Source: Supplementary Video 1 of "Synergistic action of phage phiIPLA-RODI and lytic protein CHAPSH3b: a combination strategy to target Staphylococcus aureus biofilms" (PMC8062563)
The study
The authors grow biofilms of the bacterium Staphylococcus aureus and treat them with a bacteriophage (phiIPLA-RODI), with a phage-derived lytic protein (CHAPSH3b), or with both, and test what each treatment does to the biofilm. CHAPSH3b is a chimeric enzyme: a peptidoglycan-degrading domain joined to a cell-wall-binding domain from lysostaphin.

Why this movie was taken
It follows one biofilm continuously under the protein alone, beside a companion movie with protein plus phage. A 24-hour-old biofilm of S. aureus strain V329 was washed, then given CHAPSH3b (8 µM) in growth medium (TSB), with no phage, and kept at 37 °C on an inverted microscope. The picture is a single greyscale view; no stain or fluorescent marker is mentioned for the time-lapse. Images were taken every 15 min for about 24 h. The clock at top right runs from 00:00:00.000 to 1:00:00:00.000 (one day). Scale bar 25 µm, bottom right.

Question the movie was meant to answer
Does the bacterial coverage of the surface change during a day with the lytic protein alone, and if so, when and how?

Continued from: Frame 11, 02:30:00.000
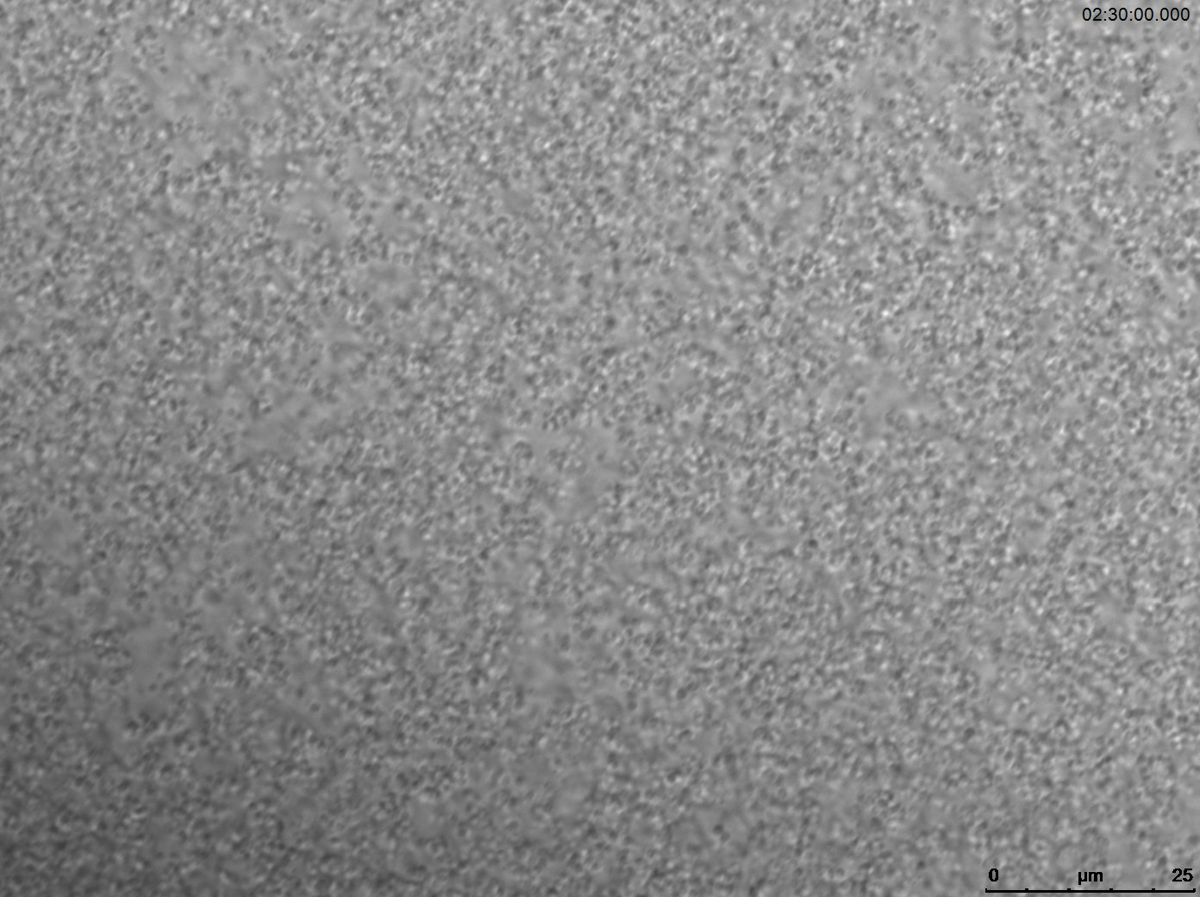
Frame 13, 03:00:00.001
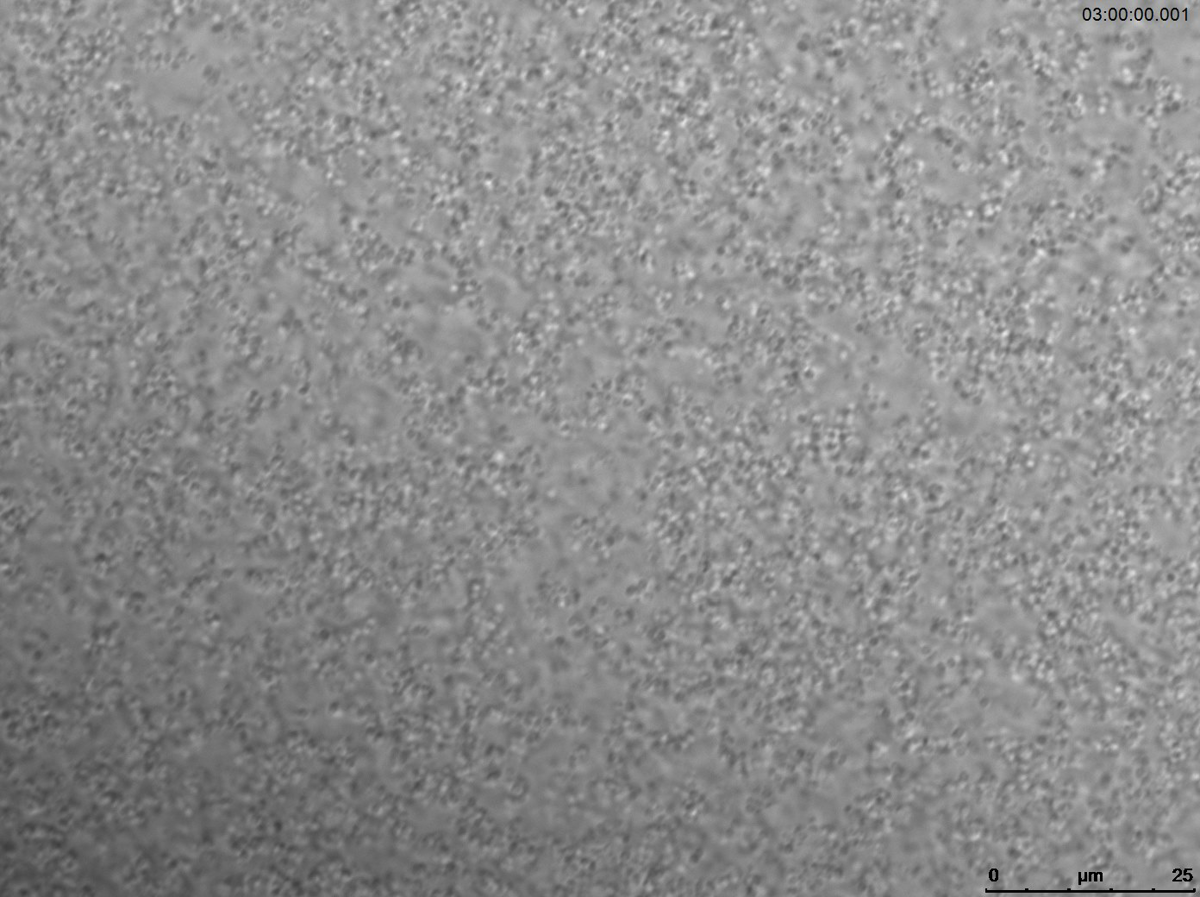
The biofilm is now breaking up from a sheet into a network of cell clusters, as expected if CHAPSH3b is removing cocci faster than division replaces them. The smooth patches widen modestly by 2 h 45 min and much more by 3 h, when many have joined into irregular lanes. One patch present at 2 h 30 min has kept its place and grown outward, so at least some openings enlarge from existing sites. Remaining cocci stay crisp across the field, which makes defocus an unlikely cause.

The acceleration probably reflects accumulated wall damage: many cells near their bursting point fail within a short window, and each loss exposes neighbours to enzyme and removes their support. Soft, blurred material in the gaps could be lysed remnants, matrix or loosened cells above the focal plane, so lysis and detachment both remain possible. Surviving clusters may be better shielded or simply slower to fail; sharp outlines do not prove they are alive.

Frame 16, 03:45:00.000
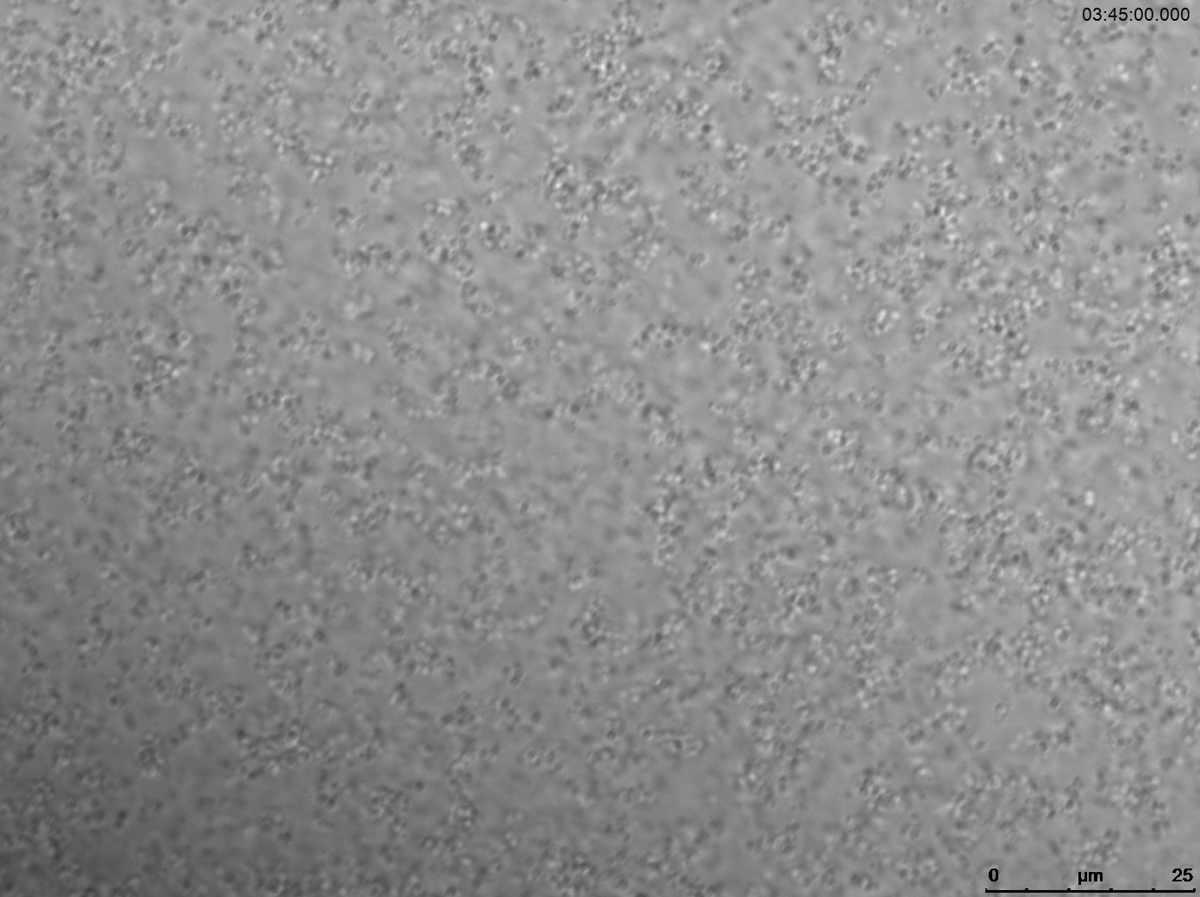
The biofilm keeps losing cocci, and what was a network of clusters is coming apart into small islands. The loss is steady: lanes between clusters are wider at 3 h 15 min and again at 3 h 30 min, and by 3 h 45 min much of the layer consists of clumps, short rows and pairs of cocci separated by smooth ground. No large sheet lifts away, so CHAPSH3b probably removes cells singly or in small groups, by bursting them or by freeing them as their neighbours fail.

Many clusters cannot be matched from one time point to the next, so the survivors seem only loosely held and probably shift as support disappears. Blurred material and a few bright, out-of-focus clumps lie among the sharp cells, and could be loosened cocci or lysed remnants still tethered by matrix. Some growth may continue, but any division is being outpaced by loss.

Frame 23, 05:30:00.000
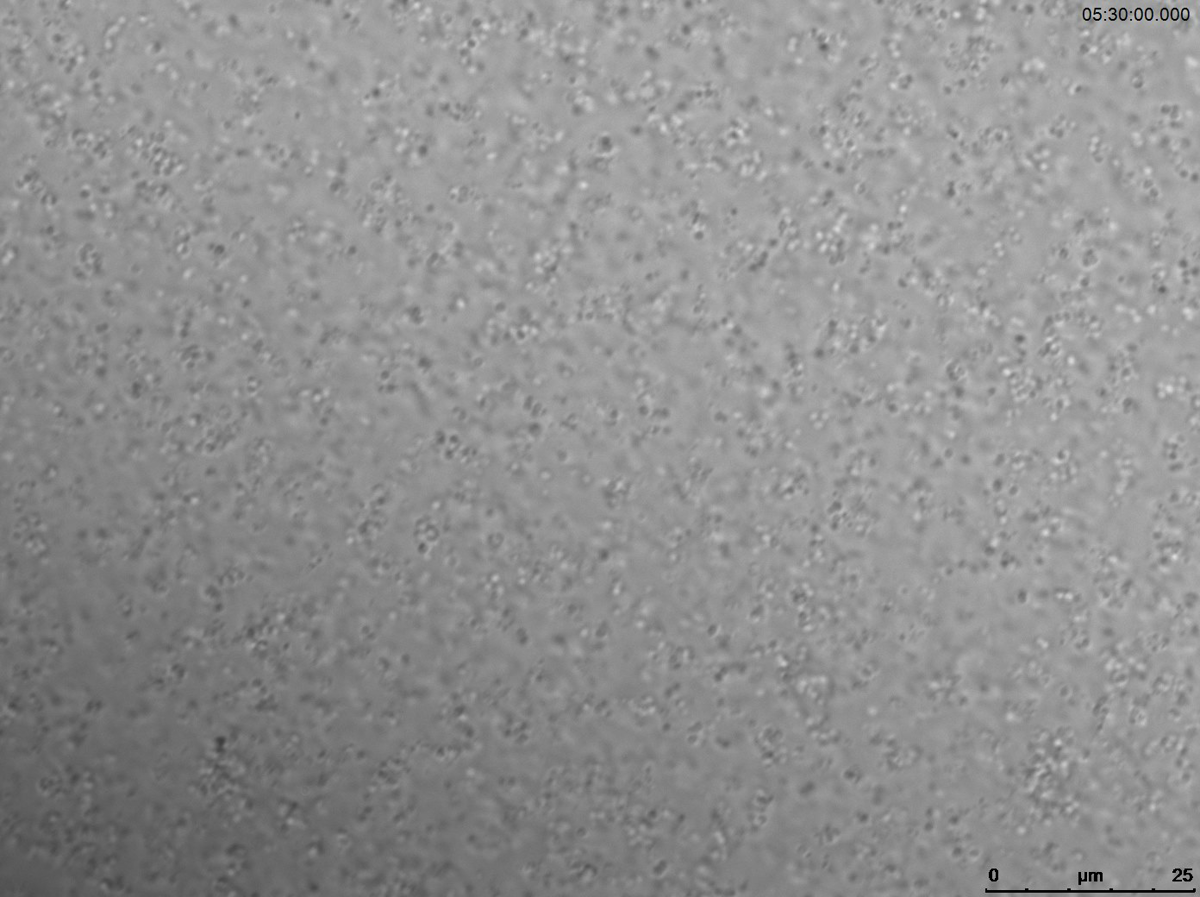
The biofilm has lost its connected structure: the remaining cocci sit as singles, pairs and small loose clumps across mostly smooth ground. CHAPSH3b thins the layer clearly until about 5 h, but between 5 h and 5 h 30 min net loss is no longer obvious. The fast phase of removal therefore seems to be ending with residual cells still present.

Few clumps keep their place over 15 minutes; one compact clump visible at 5 h 15 min cannot be matched at 5 h 30 min. Residual cocci are probably loosely tethered, or drifting and settling, so some counted as lost may simply have left the focal plane. Many soft, blurred bodies among sharp ones fit this.

The slowing could mean that the most susceptible cells are gone, that enzyme has been bound or inactivated, or that division in TSB is starting to offset killing. No cluster visibly enlarges over successive time points, so regrowth is not yet shown.

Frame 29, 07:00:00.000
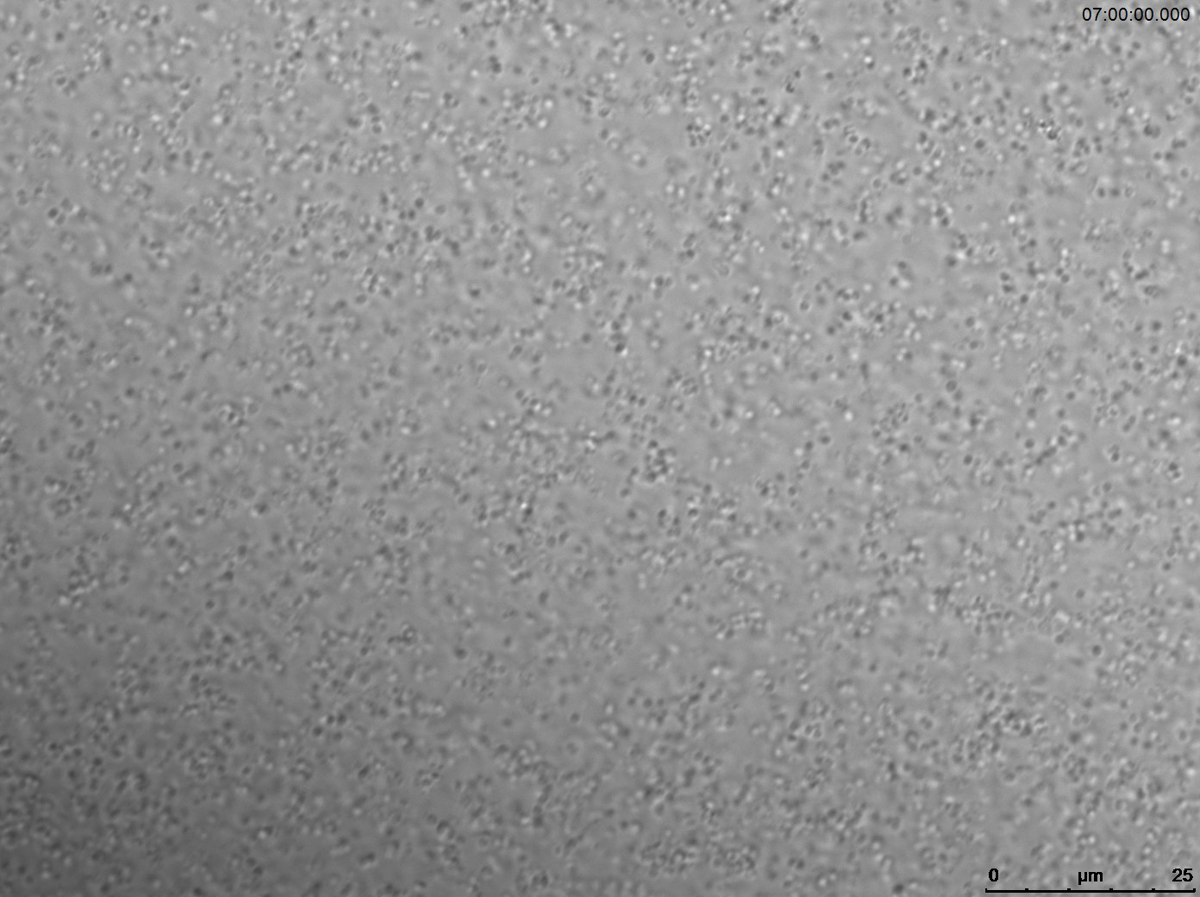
The population has stopped shrinking and is recovering: from the low around 5 h 15 min to 5 h 30 min, cocci in view become steadily more numerous, by roughly 40% at 7 h, and the open ground between them shrinks from about 60% of the surface to about 30%. The gain is small from one time point to the next but continuous from 5 h 45 min onward. Division of survivors in TSB probably contributes, but loosened cocci settling into the focal plane, or slightly better focus, would also add cells.

The cocci are not rebuilding fixed colonies. Compact clumps appear, for instance at 5 h 45 min and 6 h 30 min, but few can be followed from one time point to the next, and by 7 h almost none of the layer repeats its earlier pattern. The residual cells that still held some positions at 5 h 30 min have become, or been replaced by, a loose, mobile population without firm matrix anchoring.

Unchecked staphylococci in rich medium at 37 °C can double in roughly half an hour, so about three doublings would fit in this interval. The much smaller rise suggests that residual CHAPSH3b still kills or slows cells, that survivors are damaged, or that daughters drift away.

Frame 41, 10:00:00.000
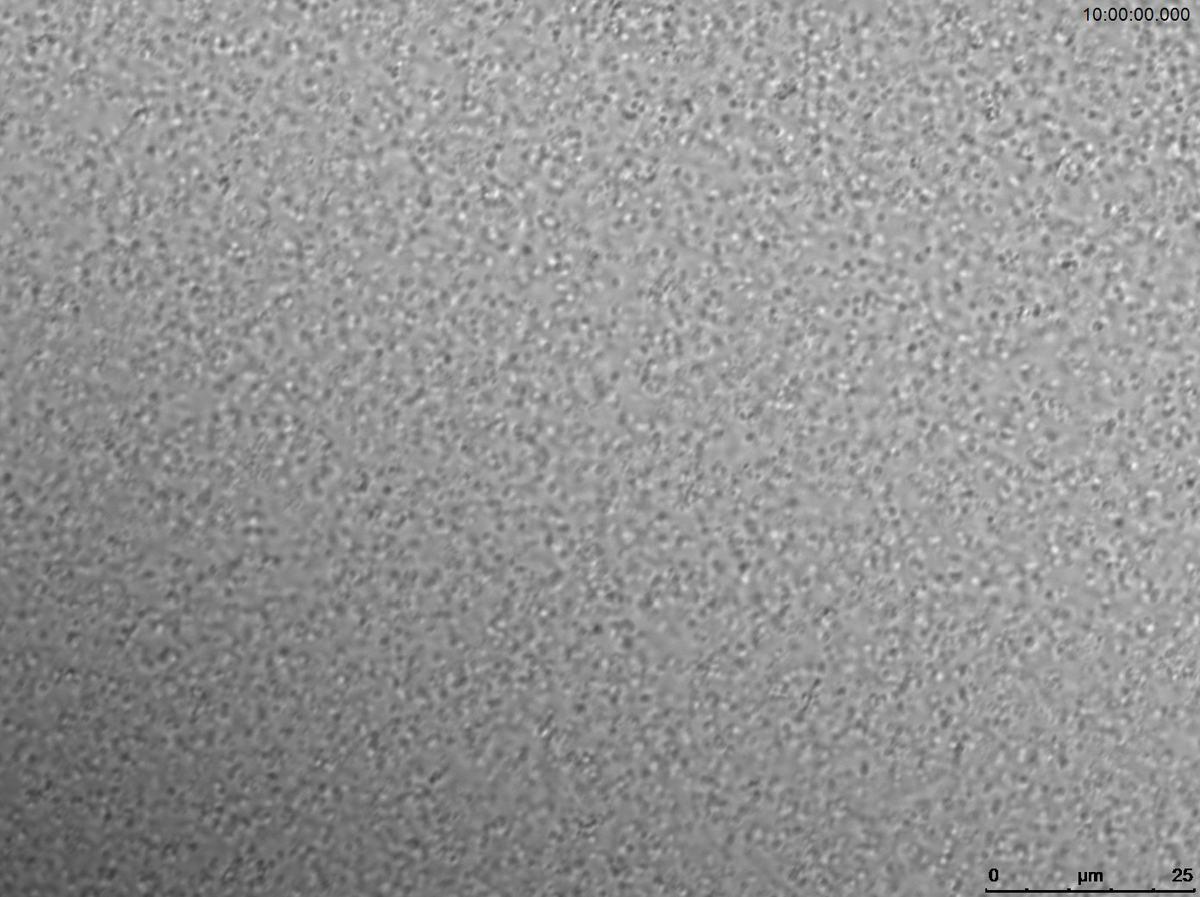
The staphylococci are now repopulating the surface, so division appears to outpace whatever killing CHAPSH3b still causes. Coccus-like bodies increase steadily from 7 h, the smooth lanes largely fill by about 9 h, and further gain to 10 h is slight. Because the rise continues over many time points and closes gaps across the field, regrowth in TSB is a better explanation than a passing change in focus, and it strengthens the recovery only suspected at 7 h. Loosened cells settling could still add to it.

The new cover is not the original biofilm restored. Cocci are spread almost evenly, many are blurred as if lying at different depths, and clumps rarely keep their place between time points. That suggests a loose, partly suspended layer with little matrix holding it.

Survivors probably outlasted an enzyme that became bound to walls and debris or lost activity; selection of less susceptible cells is possible but untested here. The late slowing may reflect crowding, which makes further divisions hard to see.

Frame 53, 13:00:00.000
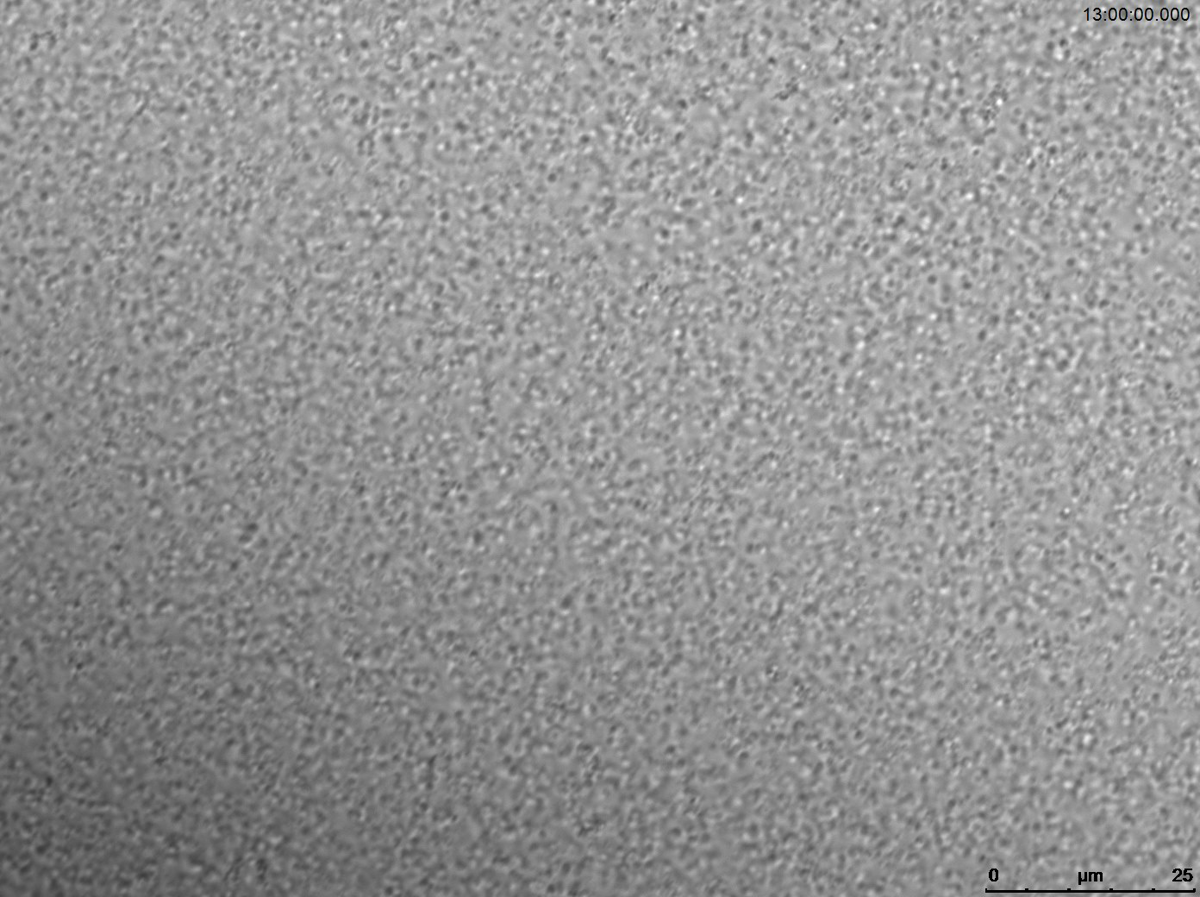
The staphylococci keep filling the surface, but slowly: most smooth patches left at 10 h narrow or close by about 11 h, and from then to 13 h the density of coccus-like bodies creeps up only slightly. Division in TSB probably still adds cells, with no sign of a second wave of lysis by CHAPSH3b. The apparent plateau need not mean growth has stopped, because once cocci overlap, new cells add depth rather than coverage. Nutrient depletion or acid build-up could also be slowing division.

Most cocci still change places between time points, but scattered groups a few micrometres across have begun to hold still. At 10 h almost none of the layer repeated its pattern after 15 minutes; by 13 h about a seventh of it does. Some of these groups remain recognisable for an hour or more. Their positions do not match those of the clusters left at 4–5 h, so they look like newly attached cells rather than survivors that never let go. Some could be trapped wall debris, or a surface layer coming into focus, but new fixed groups keep appearing, which fits re-attachment. Whether matrix holds them is not shown.

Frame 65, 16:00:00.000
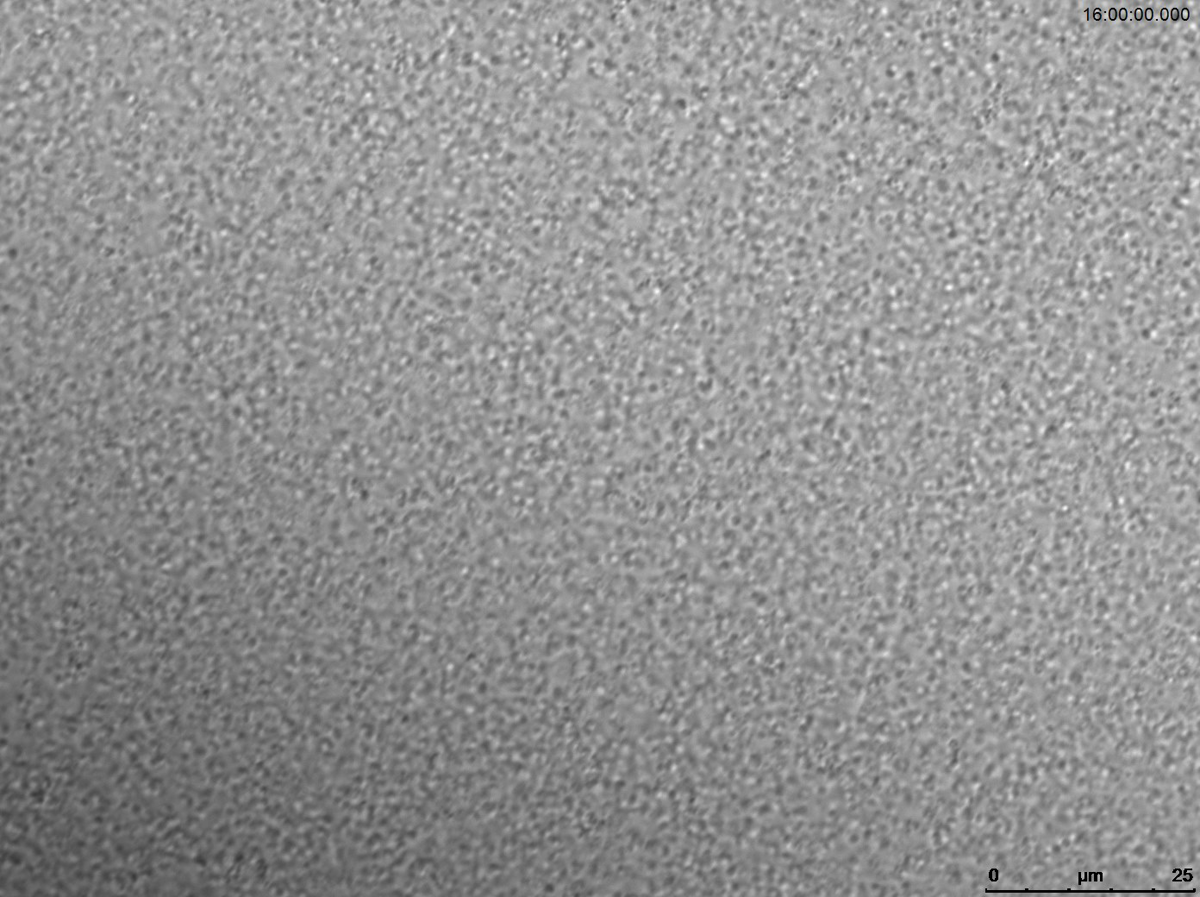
The staphylococci hold the surface at a near-steady cover from 13 to 16 h, so the slow filling seen earlier has levelled off. A few smooth patches narrow or shift, but the density of coccus-like bodies changes little. No lanes reopen, which argues that CHAPSH3b is no longer removing cells faster than they are replaced; its activity is probably largely spent, though low-level killing balanced by division would look the same.

Under this steady cover, more of the layer becomes fixed. About a fifth of it now repeats its pattern over 15 minutes, up from a seventh at 13 h, and roughly an eighth does so over an hour, as groups of cells a few micrometres across that stay in place while their surroundings move. This is what gradual re-attachment of regrown cocci would produce, probably first on the surface itself. Most cocci above and between these groups still cannot be matched, and many remain blurred, so a loose, partly suspended population lies over them. Cells could still be accumulating in depth, or nutrient depletion and acid could be pushing them towards stationary phase; this view cannot separate the two.

